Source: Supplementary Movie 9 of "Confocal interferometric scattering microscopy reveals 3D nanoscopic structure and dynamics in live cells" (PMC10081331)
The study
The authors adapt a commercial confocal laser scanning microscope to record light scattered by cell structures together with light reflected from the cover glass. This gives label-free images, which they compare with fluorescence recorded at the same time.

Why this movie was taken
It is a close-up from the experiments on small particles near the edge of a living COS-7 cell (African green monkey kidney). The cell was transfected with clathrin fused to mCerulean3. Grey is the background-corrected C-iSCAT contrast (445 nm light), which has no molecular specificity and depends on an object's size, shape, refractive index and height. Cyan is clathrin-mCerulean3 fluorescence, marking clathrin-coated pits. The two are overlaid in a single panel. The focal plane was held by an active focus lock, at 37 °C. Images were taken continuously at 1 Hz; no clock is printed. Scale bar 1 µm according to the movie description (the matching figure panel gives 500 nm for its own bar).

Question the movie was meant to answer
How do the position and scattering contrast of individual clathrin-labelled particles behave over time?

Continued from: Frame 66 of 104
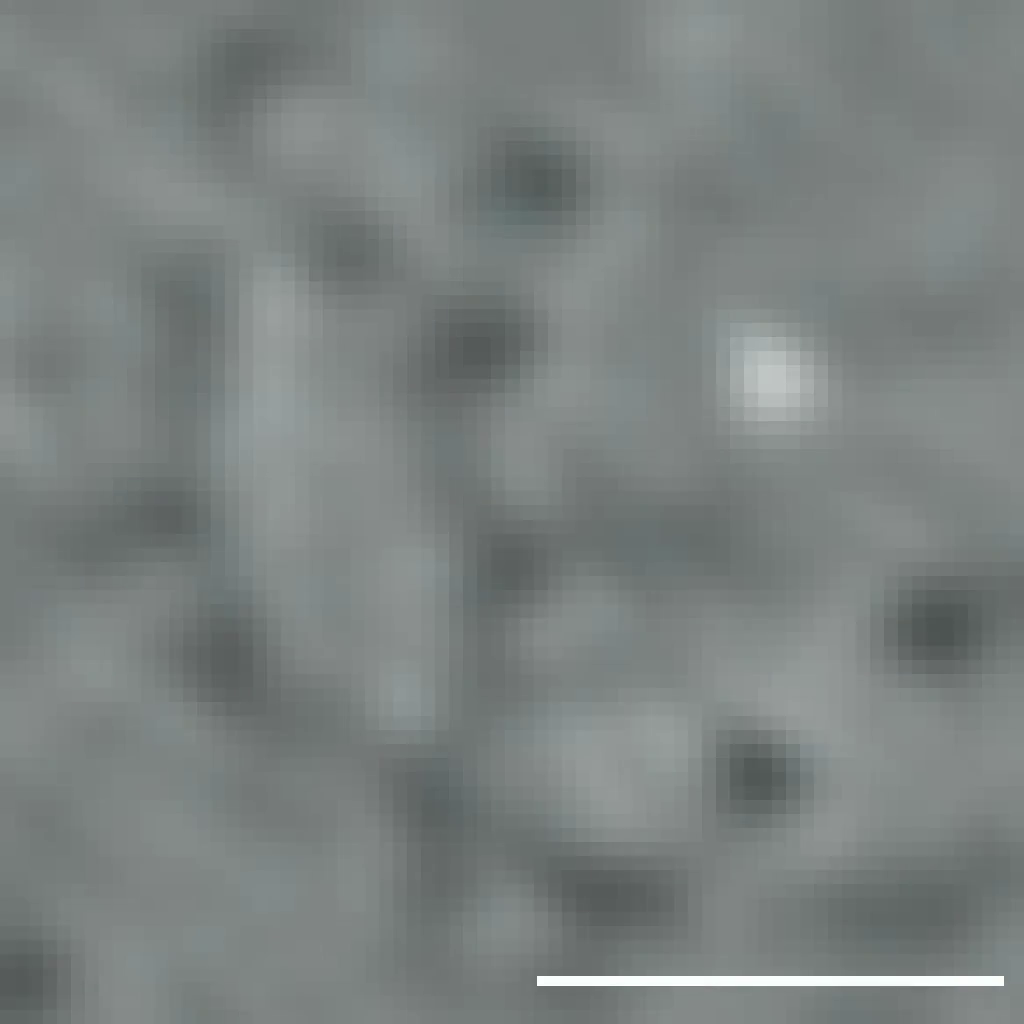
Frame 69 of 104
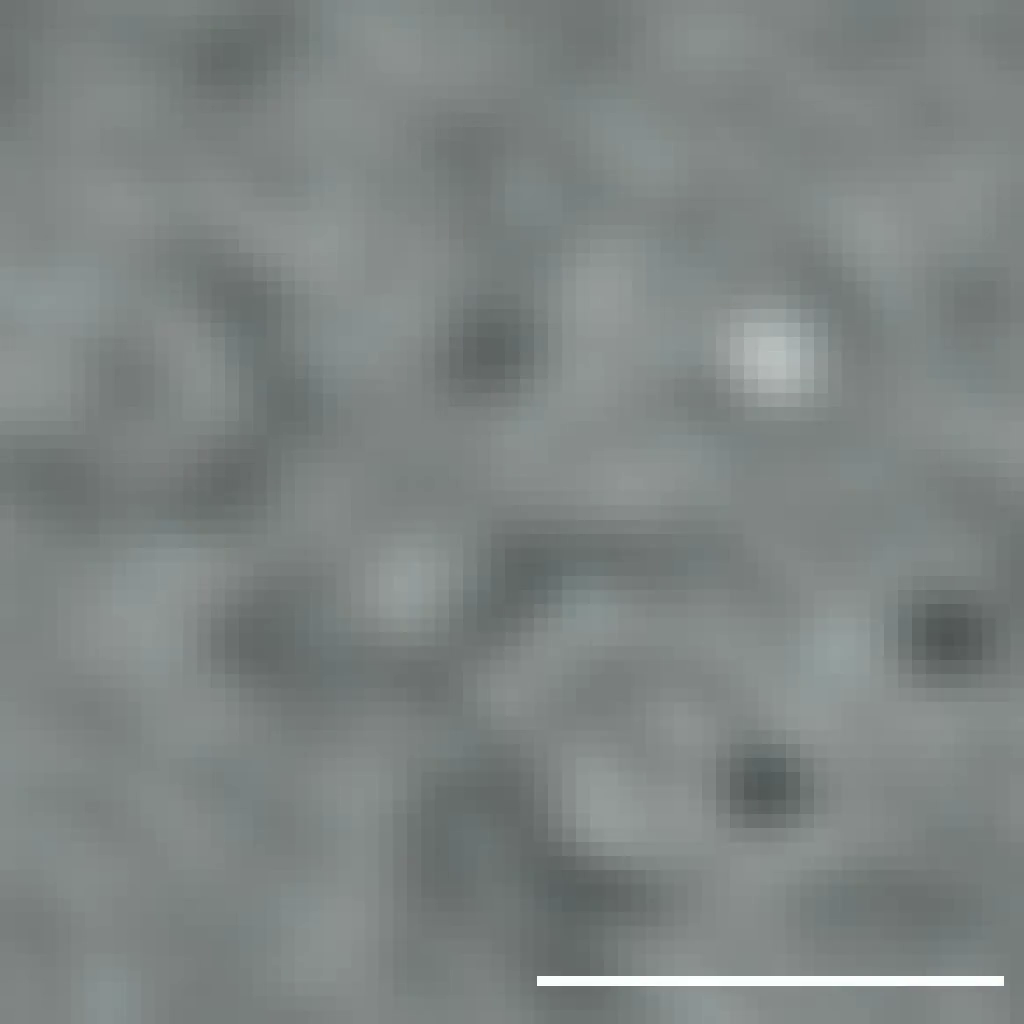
The topmost dark particle loses its contrast abruptly: it holds its site through frame 68, then that site is blank a second later, with only a faint, diffuse smudge about 0.2 µm away. Coat disassembly takes 6 to 10 s in other cells (PMC2731173), so a vesicle leaving or changing height is likelier, and the bleached clathrin signal cannot test uncoating. The particle below it pales at frame 68, then darkens and rounds up in place, showing that contrast can also dip reversibly. The remaining compact particles shift only about 20 to 40 nm, so the loss is not stage drift.

The compact scatterer I noted at frame 66 is gone a second later, so it was probably a fleeting strand segment rather than a vesicle.

The membrane network breaks its upright arm by frame 67, and the main strand ends in a hook that persists and lengthens toward the far-side strand. In the last second, that far-side strand curls around a faint spot, either by tubule sliding or by changing interference with height.

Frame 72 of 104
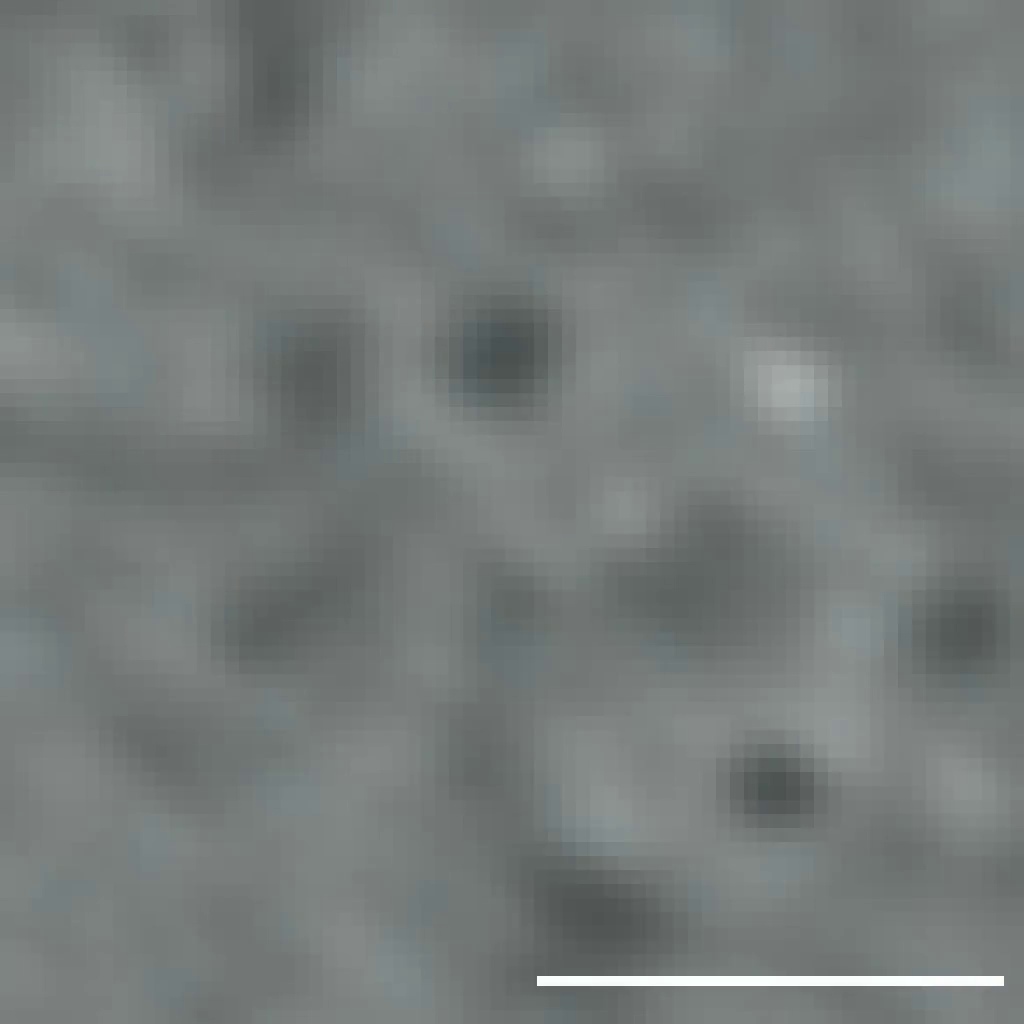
The topmost particle may have changed height rather than vanished: two seconds after it was last dark, a compact bright scatterer appears only about 40 nm from that position, strengthens at frame 71, then pales, hopping roughly 80 nm each second. Dark, then no contrast, then bright at nearly one place is the sequence expected of a vesicle changing height by roughly 80 nm through the interference fringe. Inward movement after uptake would fit, but a different vesicle arriving would look the same.

The dark particle below it becomes larger and darker at nearly the same site. Clathrin shows no clear gain there, so a height change or overlap is likelier than coat growth. The older bright spot moves about 70 nm, mostly after frame 70, and weakens, while the two lowest dark particles shift only 20 to 30 nm.

The membrane network briefly joins the hooked main strand and a descending arm into one continuous curve at frame 70, then breaks it. By frame 72 the main strand is a broad patch beside separate fragments, and the far-side curl has opened. Tubules may be retracting, or tilting out of contrast.

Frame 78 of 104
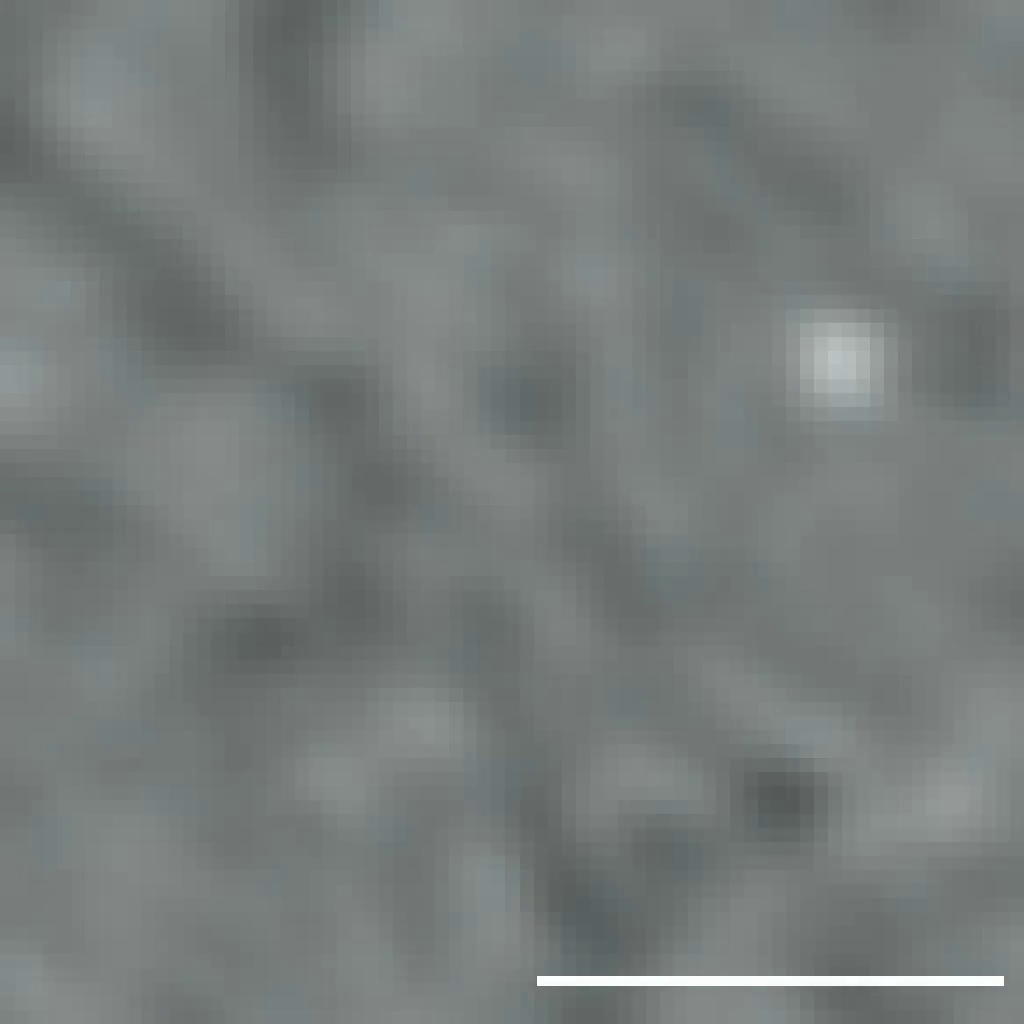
The darkest particle near the bright spot, by my tracking the lower member of the original clathrin-labelled pair, loses its contrast gradually: it holds its site through frame 75, then pales over three seconds to a faint spot about 0.1 µm away. That is faster than the 6 to 10 s uncoating phase in other cells (PMC2731173), so a vesicle changing height is likelier, though clathrin is bleached and cannot separate them. The outermost dark particle instead goes within one second, leaving only a weak smudge at frame 74, so moving away or changing height is likelier. The lowest particle persists within about 30 nm, arguing against a general focus loss.

The bright spot recovers its strength and stretches at frame 76, then jumps roughly 0.15 µm in a second, as a tethered vesicle released briefly or pulled by a motor might. The pale scatterer I linked to the topmost particle is gone by frame 73; a vesicle still moving inward would do this, but so would one passing through.

A small dark scatterer emerges beside the lowest particle from frame 74, is clearest at frame 77, then merges with or yields to a strand. The network's broad patch resolves into an arch, and by frame 78 a long diagonal strand dominates, probably tubules sliding or changing height.

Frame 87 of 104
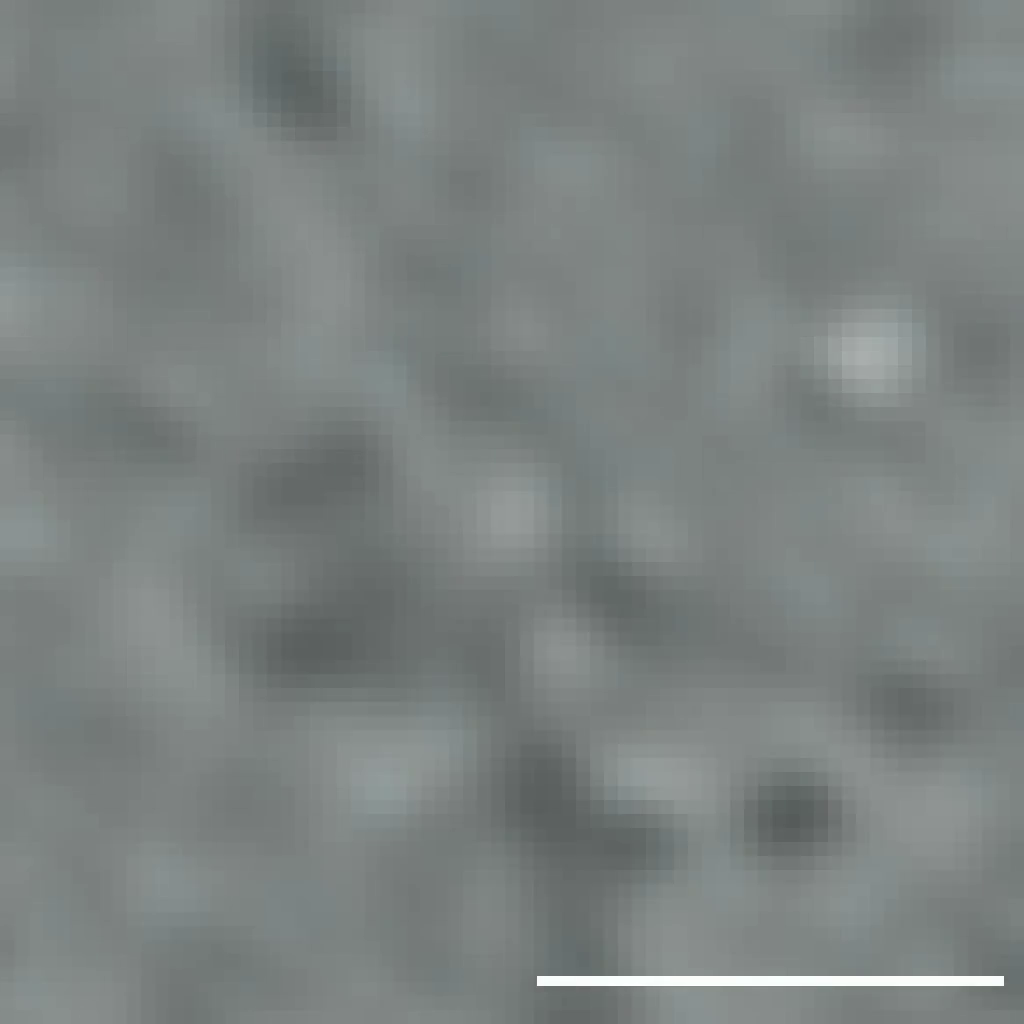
The probable lower member of the original clathrin-labelled pair seems to invert its contrast. It was dark until frame 75 and faded over three seconds; at frame 79 a bright scatterer stands about 10 nm from its frame-77 position and 80 nm from its last faint trace, strengthens at frame 80, shifts a few tens of nanometres and is gone at frame 83. This fading, reversal and loss repeats what the topmost particle appeared to do, as a vesicle moving through a height step of roughly 80 nm would. Inward movement after scission fits, but neither the direction nor the coat is shown, and a different vesicle passing through could mimic it. The older bright spot stays within tens of nanometres, ending paler and broader, so the flash is not a focus change.

The lowest particle remains dark and confined. The small scatterer beside it is distinct again at frames 79 and 81, so its earlier merger with a strand was probably overlap. On its other side, another dark spot first shows at frame 80, is compact by frame 82 and strongest at frame 86, without clear clathrin to suggest a forming pit.

The network's diagonal strand fragments within a second; pieces later form a curved hook, then two short patches, while the lower upright strand persists. Tubules could be reconnecting or changing height.

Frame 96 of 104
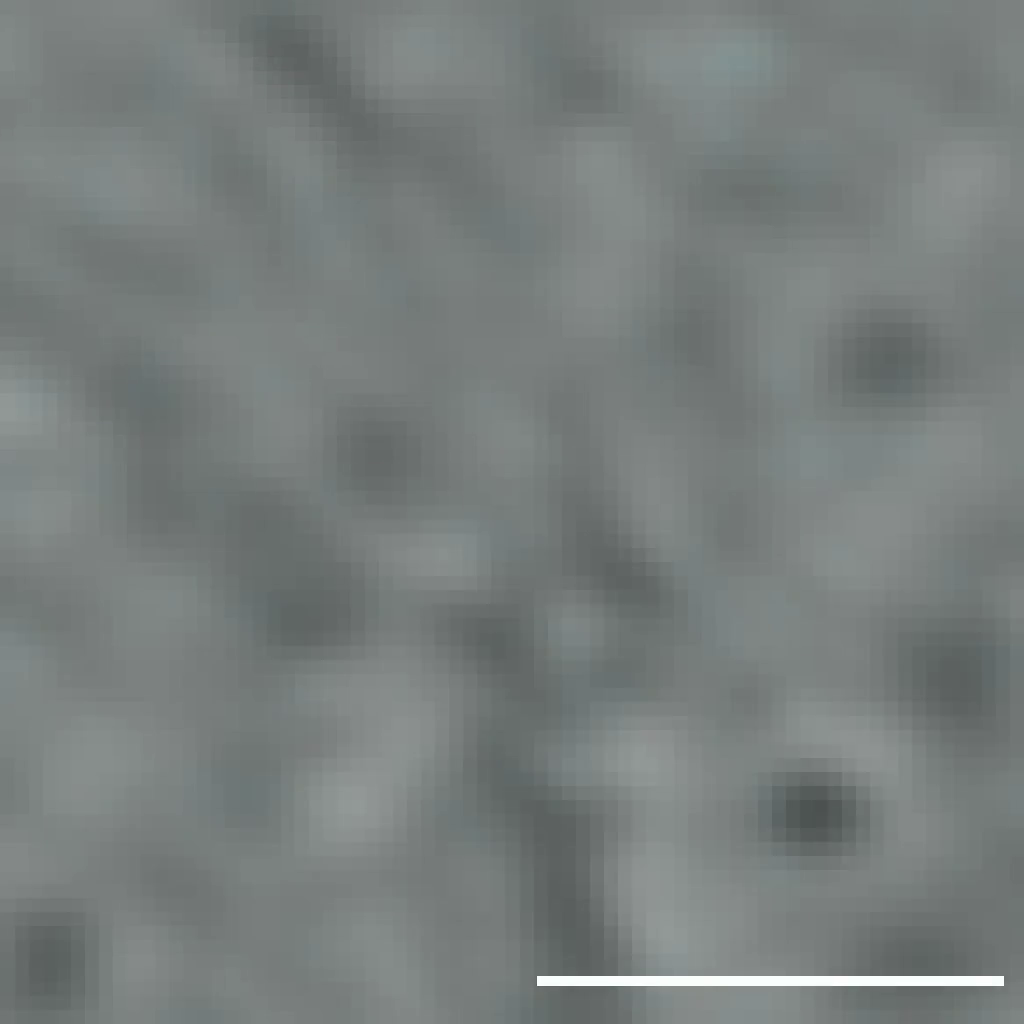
The bright vesicle-like object is lost, and it is uncertain whether its contrast inverted. It stays bright, though weaker, through frame 93, leaves at most a pale remnant at frame 94, and a compact dark spot lies about 40 nm from its last position at frame 96. A height change of roughly 80 nm could produce this sequence, with no need for coat gain or loss. A neighbouring dark scatterer sliding in fits at least as well, because one flanks the site from frame 93 and lies about 0.15 µm away at frame 95. Another compact dark spot flashes nearby for one second at frame 94. Clathrin again shows no clear change.

The lowest particle pales at frame 89, recovers, and ends darkest after shifting only about 50 nm, so the loss is not a general focus change. The scatterer beyond it stretches, then ends broader and darker, possibly through strand overlap.

The network's horizontal branch joins the upright strand by frame 89 and fades by frame 91. Two descending strands then close a loop by frame 95, which opens a second later, leaving the upright strand straight and without its side foot. Tubules could be fusing and detaching, or changing height.

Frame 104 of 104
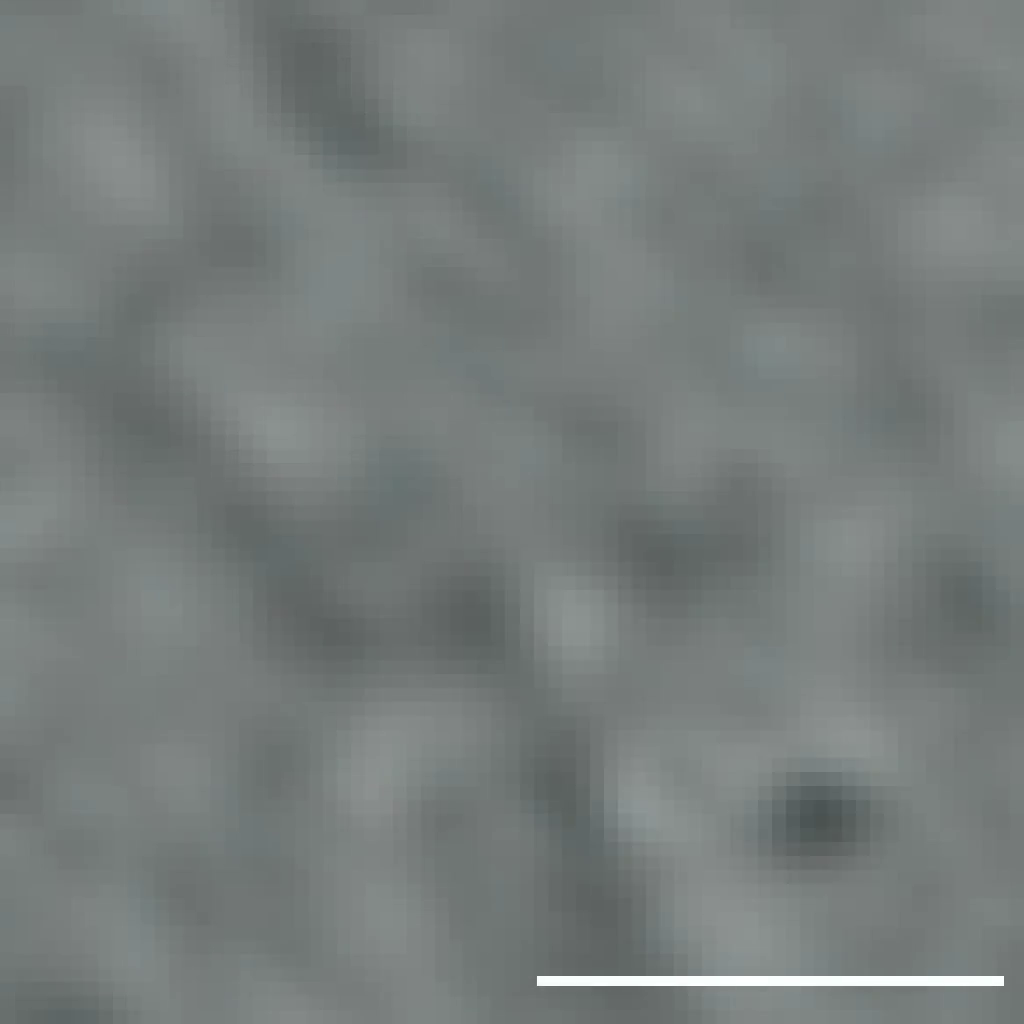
The cell's dark spot that could have been a contrast-inverted vesicle does not stay. It darkens and shifts about 0.1 µm by frame 99, flattens at frame 100, perhaps by leaving mid-scan, and is nearly gone a second later. A second dark spot, distinct about 0.5 µm to its side at frame 97, hops roughly 0.3 µm by frame 99 and is also lost by frame 100. If that is one object, mobile neighbours are common here, which further weakens the inversion reading.

The lowest particle stays dark within roughly 20 nm, so these losses are local. The scatterer beyond it wanders and pales.

The membrane network joins its upright strand to a side branch by frame 103, ending as one long, bent path, probably through tubule sliding or reconnection.

Clathrin is near noise to the end. Position and contrast vary by particle within seconds, but this movie cannot tie those changes to coat assembly or loss.

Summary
The cell margin holds small particles beside a strand network that rearranges much faster than they move. At the start, four scattering particles carry clathrin, consistent with endocytic coats on the membrane facing the glass. That image is held for six frames; once live scanning starts, all four clathrin signals fall together over frames 7 to 9 while scattering spots remain. Coats across a wider recording dim together too, so bleaching is likelier than synchronous uncoating.

One labelled particle is lost by frame 11. The touching pair separates by frame 17. The isolated particle beside the strand fades from frame 32, and the pair's upper member is lost by frame 44. The probable lower member creeps on, dims and recovers, pales over frames 76–78, then is replaced by a bright spot at frames 79–82. A dark particle that emerges around frame 38 lasts to the end, and an unlabelled bright scatterer is visible from about frame 30 to 93. Throughout, strands join, slide and break within 1–2 s, as endoplasmic reticulum tubules do; new tubules in COS-7 cells can grow about 1 µm per second (PMC11494354). Changing height could look similar.

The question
Partly. Labelled particles differ. The isolated one creeps only about 0.12 µm in 25 s and stays dark until frame 31, whereas the pair separates (frames 13–17). If my tracking is right, the lower member ends about 0.45 µm from its start by frame 69, but more than half may be sample drift: bare glass in the wider recording slides about 0.3 µm over the same time. Contrast fades, recovers, disappears or reverses over one to several seconds (frames 32–38, 41–44, 75–83), without matching changes in position. Height, strand overlap and particle exchange could all contribute. Clathrin is bleached within seconds, so later particles cannot be confirmed as coated, and contrast cannot be tied to coat growth or loss. Distances assume the 1 µm bar, which the spots' width of about 0.18 µm supports.

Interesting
1. Compact particles are rarely carried by strands rearranging beside them (frames 26, 47, 58). They may lie at another height or be anchored separately. Confidence is moderate for the uncoupling and low for its cause. An endoplasmic reticulum marker, a plasma membrane marker and microtubule depolymerization would test it.

2. One scatterer stays bright for about a minute among dark ones (frames 55, 69). It may be a vesicle held roughly 80 nm higher or lower, or one with different optical properties. Confidence is moderate that it is one object and low on its identity. Two-wavelength scattering, height stacks and endosome or lysosome markers would help.

3. Two dark particles seem to end the same way: contrast fades, turns bright within about 40 nm, and vanishes seconds later (frames 68–73 and 75–83). One is probably the labelled pair's lower member. Vesicles moving inward after scission would do this. Confidence is moderate that each is one object and low that it is endocytosis. A photostable clathrin label with dynamin or auxilin, a dynamin block and calibrated height would test it.

